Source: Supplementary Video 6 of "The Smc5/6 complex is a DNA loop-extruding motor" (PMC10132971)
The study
The authors purify Smc5/6, an ATP-using SMC protein complex, from Saccharomyces cerevisiae and watch by single-molecule fluorescence microscopy what it does on DNA. No cells are filmed.

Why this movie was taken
It follows labelled Smc5/6 and DNA together on one 48.5-kbp lambda DNA molecule, tethered to the glass at both ends, with ATP. DNA is stained with Sytox Orange; Smc5/6 carries Alexa 647 (at most one dye per complex; about 68% are labelled, and dyes can bleach). The two colours are excited alternately. Standard conditions are 2 nM protein, 30 °C; buffer flow is probably off. Rows: DNA (top), Smc5/6 (middle), merge (bottom; DNA cyan, Smc5/6 red). The top two rows use false colour, blue low to red high. Right: camera image at the current time. Left: kymograph, with position along the DNA vertical and time running left to right, filled in up to the green line. Printed clock 0.0 to 56.0 s. No scale bar.

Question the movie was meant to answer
How do the position and brightness of the Smc5/6 signal change over time, and how does this relate to the distribution of DNA along the molecule?

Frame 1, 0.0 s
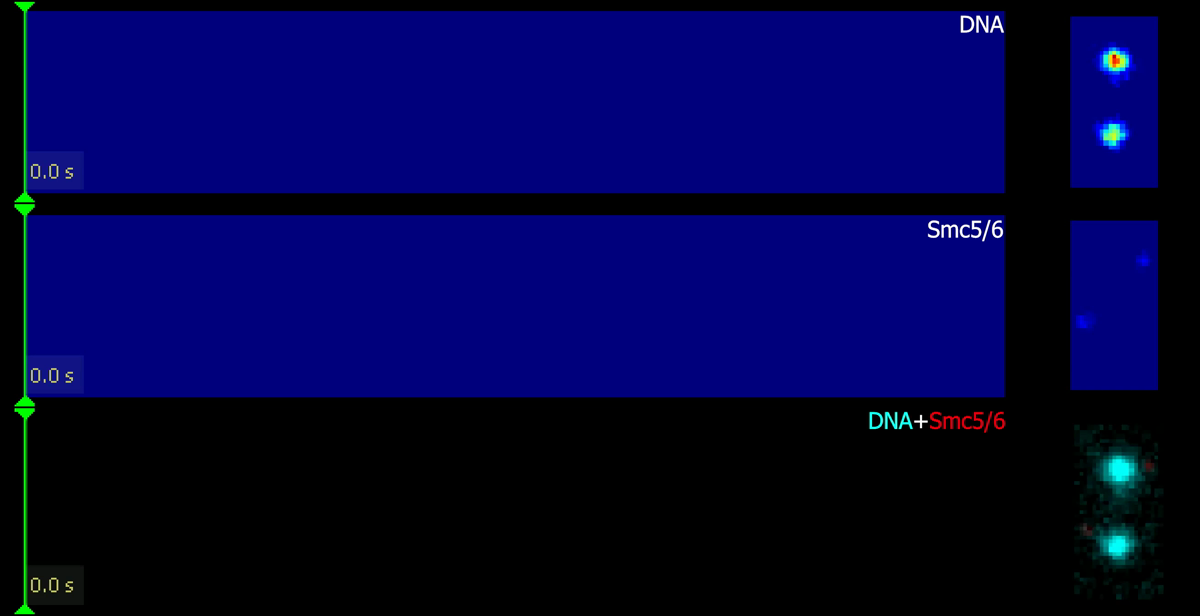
A single 48.5-kbp DNA molecule is held by its two ends, and purified yeast Smc5/6 with ATP can act on it without other cellular proteins. Smc5 and Smc6 are long coiled-coil proteins joined at a hinge; their ATPase heads are bridged by Nse subunits, and ATP binding and hydrolysis drive the ring through shape changes. The related condensin and cohesin use such cycles to reel DNA into loops. Smc5/6 could instead bind and stay put, slide, walk along DNA or clump it. Sytox Orange reports how much DNA lies at each place, so a loop would gather DNA into one spot while draining the rest. Alexa 647 brightness suggests how many complexes sit there, though unlabelled complexes and bleaching make that count a minimum.

At time zero the DNA shows no obvious loop between its ends. Its stain is concentrated in two spots, one brighter, with little signal between them. These are probably slack DNA coiled near the two tethers, with the middle blurred by thermal motion, although pre-existing compaction cannot be excluded from one image. Smc5/6 is not visibly bound: its two faint spots lie beside the DNA axis, so they are probably complexes or free dye, and one image cannot tell whether they are stuck to the glass or drifting past. The kymographs are still empty.

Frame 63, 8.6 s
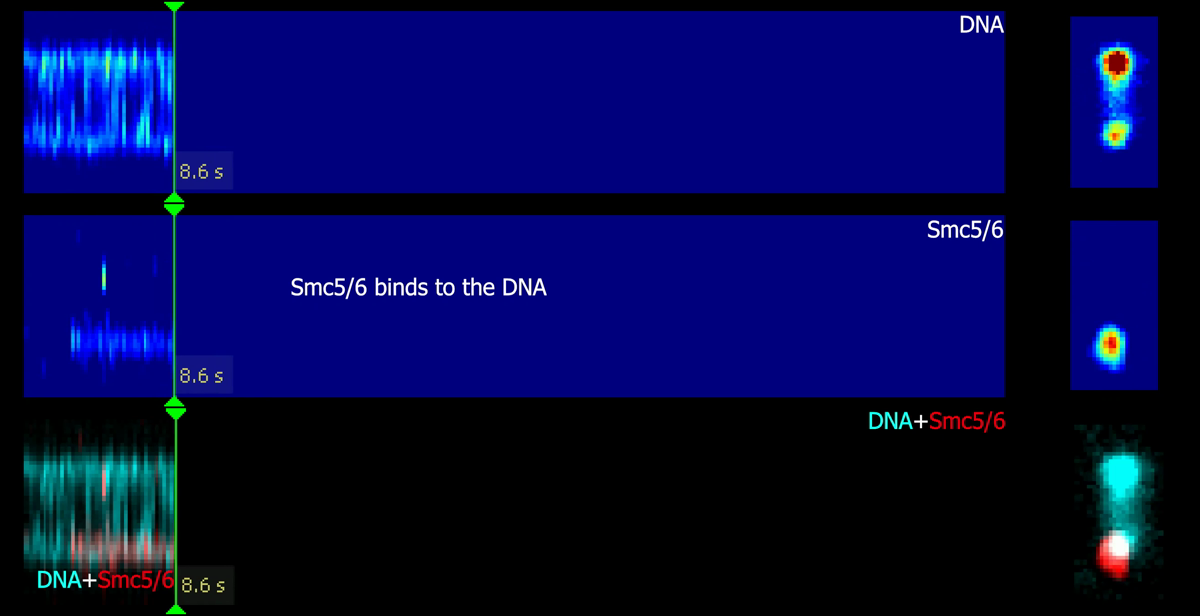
Smc5/6 has now landed on the DNA and held on. Its signal appears in one jump at about 2.8 s near the lower tether and keeps its place to 8.6 s, flickering without a lasting rise. A single jump fits one labelled complex, or a ready-made pair arriving together; unlabelled partners would go unseen. DNA near a tether moves little, so the steady position cannot yet separate tight binding from slow sliding, and sticking to the glass beside the tether is not fully excluded. A second signal, at about 4.5 s toward the other end, vanishes almost at once, probably a brief encounter that never became stable.

The DNA has not visibly responded. Its stain shifts between the ends and the middle from moment to moment, before and after binding alike, which favours thermally moving slack over pre-existing compaction. No lasting DNA gain forms at Smc5/6, so binding alone has not produced a detectable loop within about 6 s.

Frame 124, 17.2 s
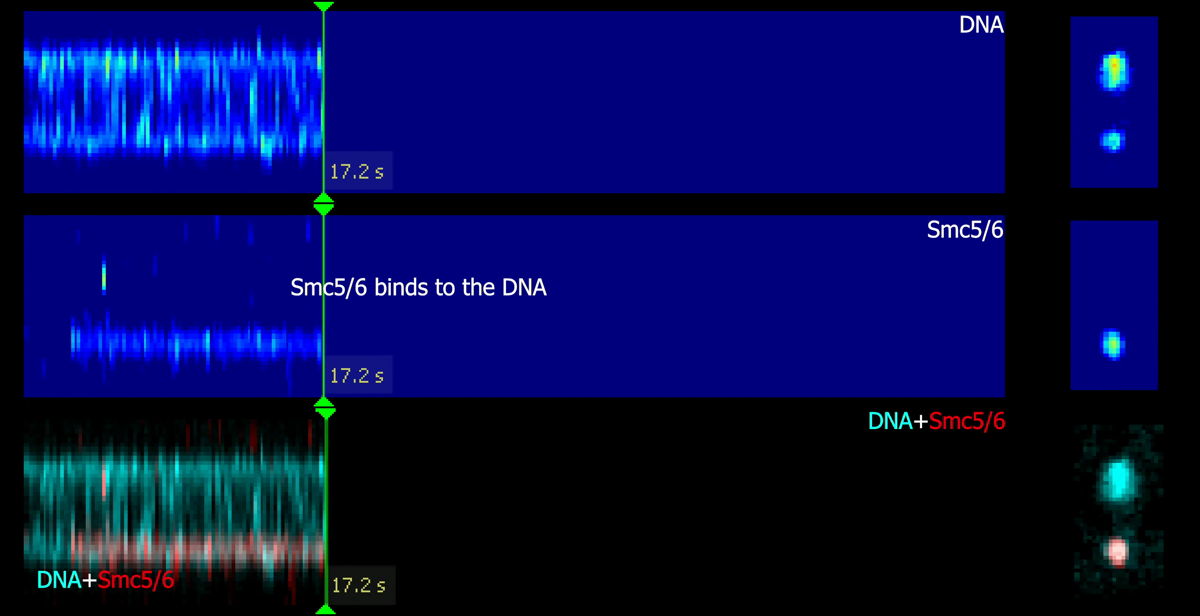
Smc5/6 remains bound but has not visibly begun to reshape the DNA. Its signal holds the same place near the lower tether, extending the stay to about 14 s, and flickers around a constant level, so no further labelled complexes are accumulating. Single-frame specks elsewhere, some off the DNA, are probably complexes or dye passing by.

The DNA is clearly slack: at 14.4 s it bows sideways into a broad arc between its fixed ends, which further weakens the idea of pre-existing compaction. By 15.8 s much of it has swung toward the Smc5/6 end, yet by 17.2 s that end is faint and the opposite end brighter. A growing loop should keep the DNA it gathers, so this was probably thermal motion. Smc5/6 did not follow the swing, which fits binding close to the tether but still permits sticking to the glass. If bound, it may be waiting to capture a second DNA segment or gain a partner, or may simply be inactive.

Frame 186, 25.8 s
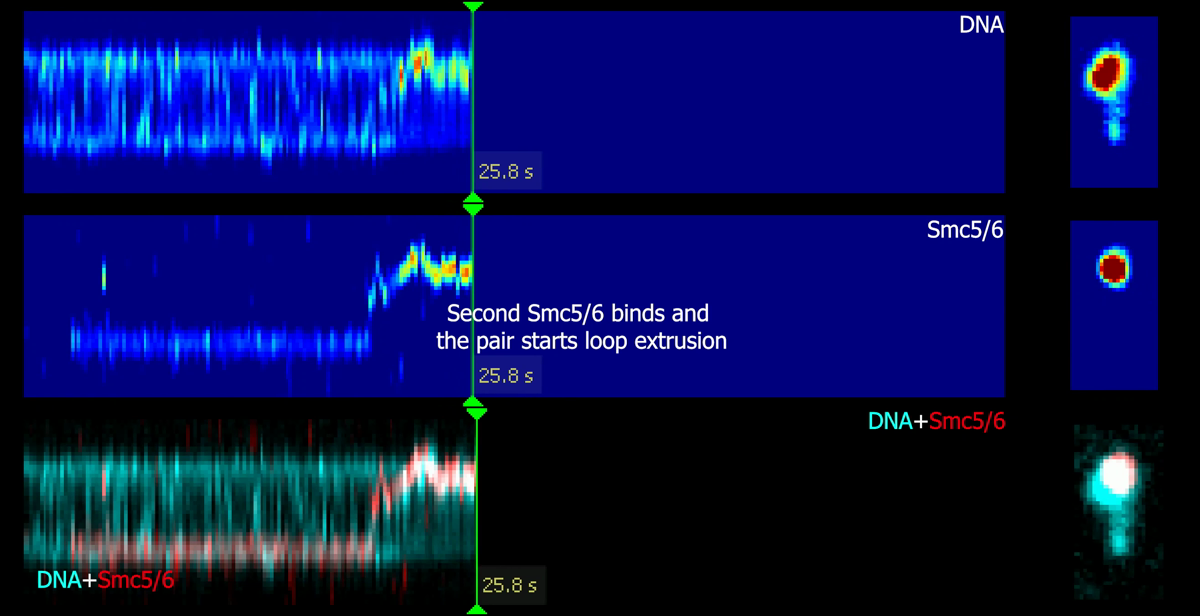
Smc5/6 has gone from waiting to gathering DNA, apparently once a partner joined. At about 19.7 s its signal leaves the tether and appears near the middle of the molecule within about 0.4 s. This is abrupt: another movie of this study shows a lone Smc5/6 taking about 15 s to walk across roughly two thirds of its DNA. For two images faint signal shows at both places, so the first complex may have slid quickly, or a new one may have landed as it left. Until about 21.5 s the signal wanders back and forth and swings sideways with the bowed DNA at 20.0 and 20.4 s. It is therefore on the DNA, not the glass, and thermal motion of slack accounts for much of its path. Net movement toward the other tether may still be translocation, as captioned; Smc5/6 can translocate as well as extrude [PMC10191858].

At about 21.6 s its signal roughly doubles in one image, which fits a second labelled complex arriving, as captioned. DNA builds up at Smc5/6 in the same image, and the strand near the vacated tether loses about half its stain within 1 to 2 s. Unlike earlier thermal swings, this lasts to 25.8 s, while the remaining DNA becomes a faint, straighter strand, probably drawn taut. The DNA mass bulges to one side of Smc5/6, as expected for a loop held at its base. Loop extrusion, probably powered by ATP hydrolysis, fits best; clumping is less likely but not excluded.

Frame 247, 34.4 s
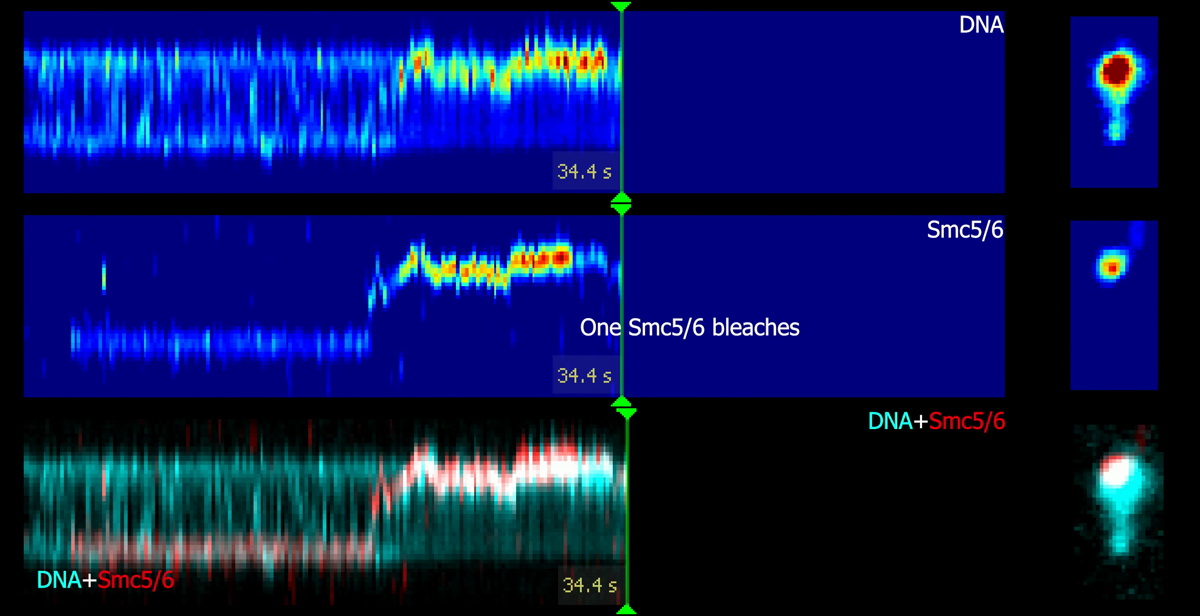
The loop has survived while the Smc5/6 signal holding it fell by about half. DNA stayed concentrated beside Smc5/6, and the strand toward the far tether stayed faint, so extrusion had largely finished and the loop was mainly being held. At about 28 s, DNA and Smc5/6 jumped together toward the nearer tether and both brightened. Smc5/6 may have pulled in DNA from that side or let some slip out on the other. Because both signals rose together, steadier motion near the tether could explain the brightening without a third complex.

At about 31.5 s, Smc5/6 dropped in one step while staying in place, supporting two labelled complexes. The remaining signal matches the moving one seen before DNA gathered but is brighter than the first complex was at its own tether, so brightness varies along the DNA and a step at one place is the safer count. The DNA mass did not shrink with it, which favours dye bleaching, as captioned, although departure of one complex while the other kept the loop is possible.

From about 33.6 s, Smc5/6 shifts toward the middle, the DNA mass dims and the strand toward the far tether gains about a quarter, so a little looped DNA may have slipped out. By 34.4 s the mass is compact near the tether again, too soon for loop release.

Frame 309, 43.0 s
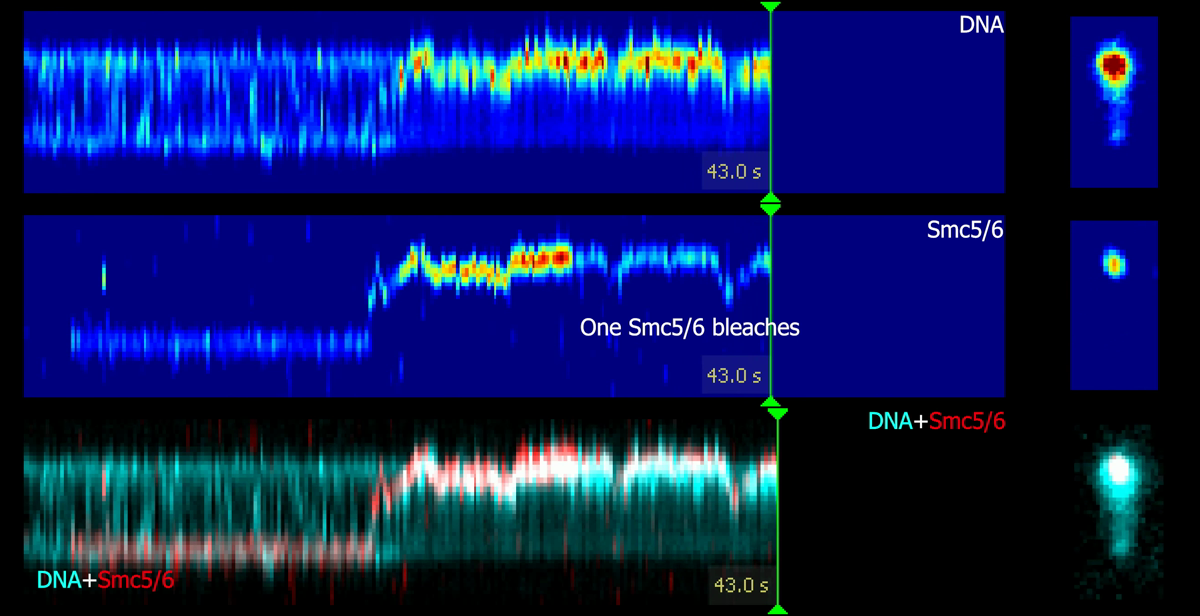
Smc5/6 still holds the DNA loop, but the loop's base is not locked in place. After the brief dip at 34 s, Smc5/6 and the DNA mass stayed together near the tether until about 40 s. Smc5/6 kept the level of one labelled complex, so the loop has now lasted over 11 s since the drop. This fits bleaching of a partner that is still present, though a single complex could also hold the loop.

At about 40.5 s Smc5/6 lurches toward the middle, further than before, and creeps back by about 42 s. The strand toward the far tether brightens by about a fifth and then fades again, never nearing its level before the loop. At 40.4 s the DNA mass almost disappears for one image, but total stain falls too, so part of this is probably the loop leaving focus. At 41.6 s the mass has swung sideways while Smc5/6 stays on the axis, as expected for a floppy loop held at its base. True release looks different: in another movie of this study the DNA spreads back along the whole molecule and stays spread. Smc5/6 probably slipped briefly, letting a little DNA out, then reeled it back; thermal motion of the tethered strand could contribute.

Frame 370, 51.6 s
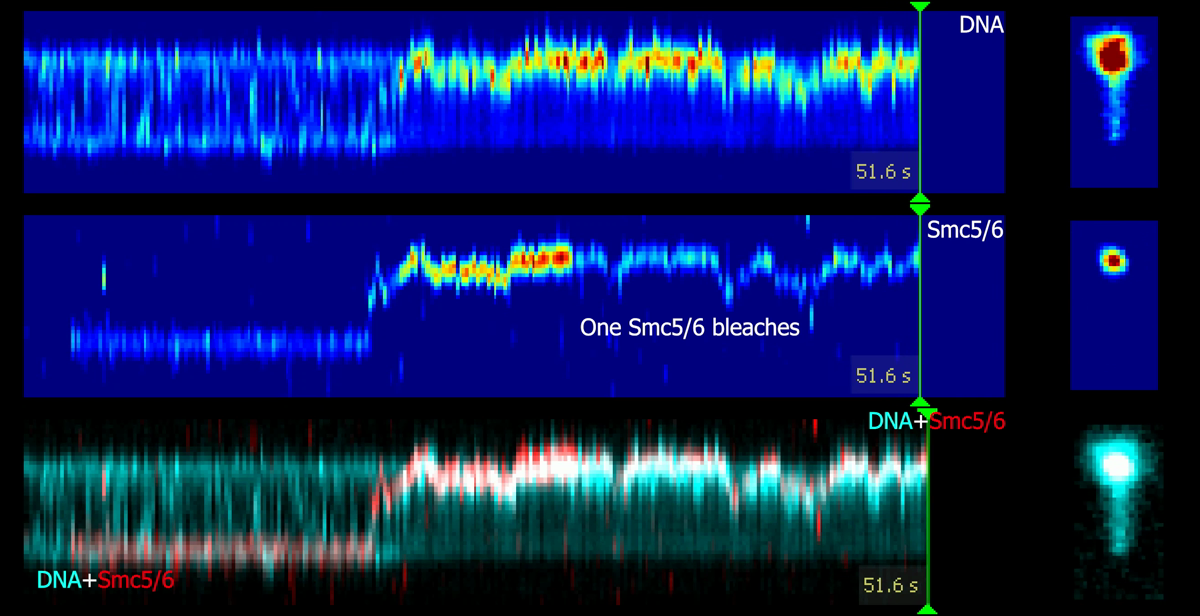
Smc5/6 still holds most of the gathered DNA, but the loop's base keeps wandering and being restored. Just after 43 s, Smc5/6 moves toward the middle of the molecule and lingers there for nearly three seconds, longer than in either earlier excursion. It then returns near the tether by about 46.6 s. The DNA mass moves with it both ways, so Smc5/6 has not simply slid off the loop.

During this excursion the strand toward the far tether gains only slightly, so little looped DNA can have escaped. At 45.8 s the mass is dimmer and more spread out, and Smc5/6 lies off the axis, to one side of it, so the strand had some slack. The strand did not brighten at that moment and total stain fell, so the dimming itself is probably the loop swinging out of focus. By 47.2 s the mass is compact and bright again, ruling out lasting release. Shorter excursions follow at about 48.5 and 50 s.

Smc5/6 may slip and reel DNA back in, although thermal motion could do much of this. Two bright signals at 45.0 and 45.2 s, away from the loop's base, last one image each and are probably complexes passing by. The Smc5/6 at the base flickers without a lasting rise, so no new labelled complex explains the recovery. The loop has outlasted the 31.5 s drop by 20 s.

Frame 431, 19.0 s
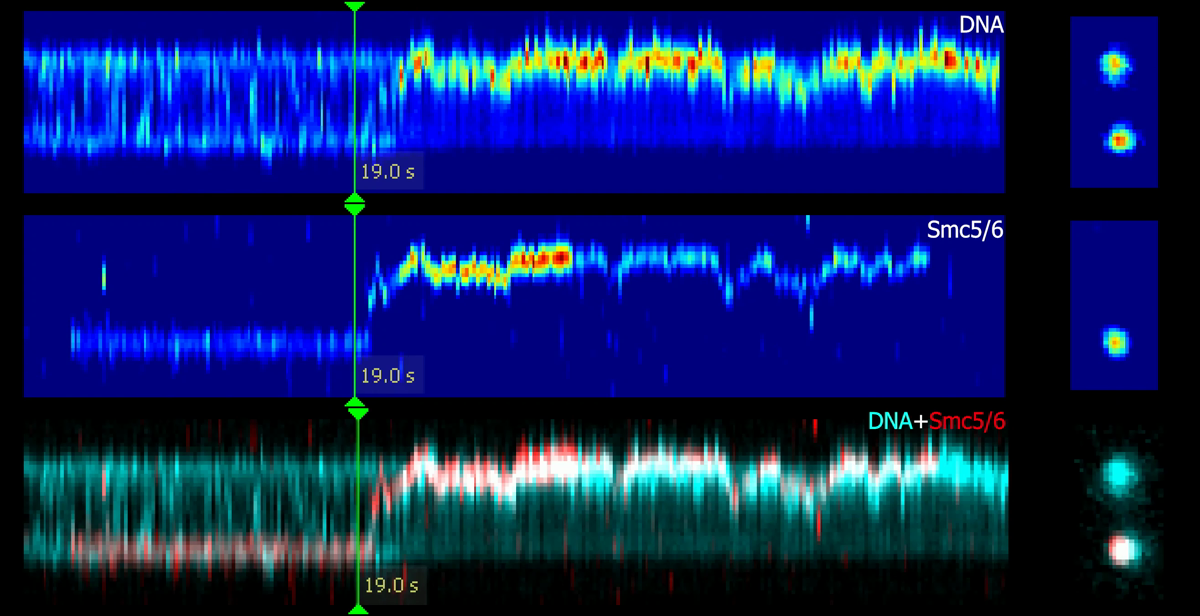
Smc5/6 has stopped reporting its position, but the DNA loop it made is still there. The last labelled complex disappears in one step at about 52 s, as expected for a single dye, and the DNA mass stays near its tether until recording ends at 56.0 s. If Smc5/6 had left, the loop should have lost its holder and slack should have spread back along the molecule, as another movie of this study shows when a loop is released. Here the strand toward the far tether stays as faint as before. This favours bleaching, as captioned, with dark Smc5/6 still at the base, although an unlabelled complex could have taken over. At 53.2 s a faint Smc5/6 signal flashes on the DNA mass for a single image, probably a brief encounter. The mass swings sideways and varies in brightness, so a small loss of looped DNA cannot be excluded.

The clock then restarts, so the return to two DNA spots with one Smc5/6 near the opposite tether at 19.0 s is replay, not loop release. The contrast is telling: about 16 s of lone labelled Smc5/6 binding left the DNA slack, whereas the later loop lasted over 30 s.

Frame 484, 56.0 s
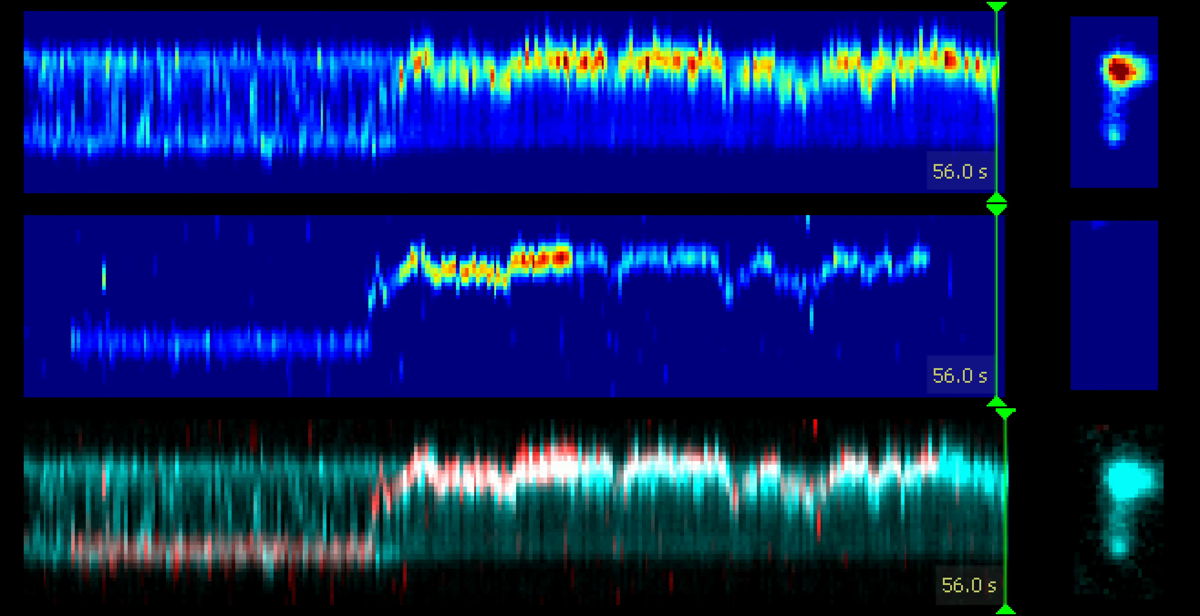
The completed record gives the order: lone labelled Smc5/6 sits on slack DNA, its signal moves off the far tether at about 19.7 s with the DNA still slack, and at about 21.6 s it roughly doubles. DNA collects there in that same 0.2 s image and then drains from the rest, so the link between a second complex and gathering is close, but their order cannot be resolved. The second showing replays the same recording at one image per second, so it is not independent evidence. Whether the mid-DNA signal is the first complex or a replacement also stays open.

The gathered DNA behaves as a loop held at its base. It swings to one side of Smc5/6 at 31.0 and 37.0 s, and to the other side of the strand by 56.0 s, whereas a tight clump should stay centred on Smc5/6. The strand toward the far tether stays at about half its earlier stain for about 34 s, apart from small, brief gains, through both drops in Smc5/6 signal, so the loop was largely kept. This fits a pair of complexes extruding and then holding a loop. One molecule cannot prove that pairing is required, or that ATP hydrolysis drives it.

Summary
Smc5/6 uses ATP-driven shape changes in a ring-like complex to act on DNA, here without other cellular proteins. At first, the tethered DNA was slack and its stain shifted thermally. One Smc5/6 signal bound near one tether at about 2.8 s and stayed for 17 s without gathering DNA. At about 19.7 s it jumped within about 0.4 s to the middle of the molecule, then swung with the slack strand while moving toward the other tether. At about 21.6 s its signal roughly doubled, probably as a second labelled complex joined. DNA collected there from that same image and over the next 2 s, while the remaining strand lost about half its stain and straightened, as expected when a loop takes up slack.

Smc5/6 and the gathered DNA shifted together at 28 s. Smc5/6 fell by about half at 31.5 s and vanished at about 52 s, yet the DNA mass persisted to 56.0 s. Its base wandered around 34, 40.5 and 43 to 46 s, but recovered. Dark complexes probably still held the loop.

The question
The movie answers this clearly for position and timing, but only partly for mechanism. The 17.2 s frame shows dim, stationary Smc5/6 on slack DNA. The kymograph at 34.4 s shows Smc5/6 moving, then roughly doubling together with a lasting DNA gain, before its brightness falls back in one step. At 51.6 s the lone labelled signal still sits with the DNA mass; at 56.0 s the signal is gone but the mass remains. DNA gathering therefore starts with the rise in Smc5/6 but does not track its later drops, which favours bleaching. In another movie of this study, by contrast, loop release spreads DNA back along the whole molecule. This supports loop formation by a pair, but one molecule cannot prove that pairing or ATP hydrolysis is required.

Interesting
First, Smc5/6 moved between about 19.7 and 21.5 s before DNA visibly gathered. A lone complex may walk or slide without extruding; Smc5/6 is known to translocate as well as extrude [PMC10191858]. Confidence is low that this stretch shows walking: the first jump was far faster than the 15 s walk in another movie of this study, signal showed briefly at both places, and later motion followed the bowing DNA. The first complex could have been replaced or carried. Tests: taut DNA, an ATPase mutant, and two differently coloured labelled pools.

Second, the loop's base wandered further after the 31.5 s drop, then recovered. In the excursions at 34 and 40.5 s the strand outside the loop gained about a fifth to a quarter in stain, then lost it again, as if Smc5/6 slipped and reeled DNA back. Its grip may have weakened if a partner left. Confidence is low: thermal motion and loss of focus contribute, and earlier it had also jumped at 28 s. Tests: many molecules, lower laser power to separate bleaching from departure, and swapping ATP for a non-hydrolysable analogue after the loop forms.

Third, most DNA gathered within about 2 s, suggesting several kilobases per second. For comparison, a condensin model takes about 1 kbp/s without load [PMC8497514]. The rapid change is clear, but the rate is uncertain because the stain was not calibrated and is saturated in bright spots, and the pair may have caught DNA that thermal motion had already brought close. Tests: calibrate intensity, then vary ATP and DNA tension.

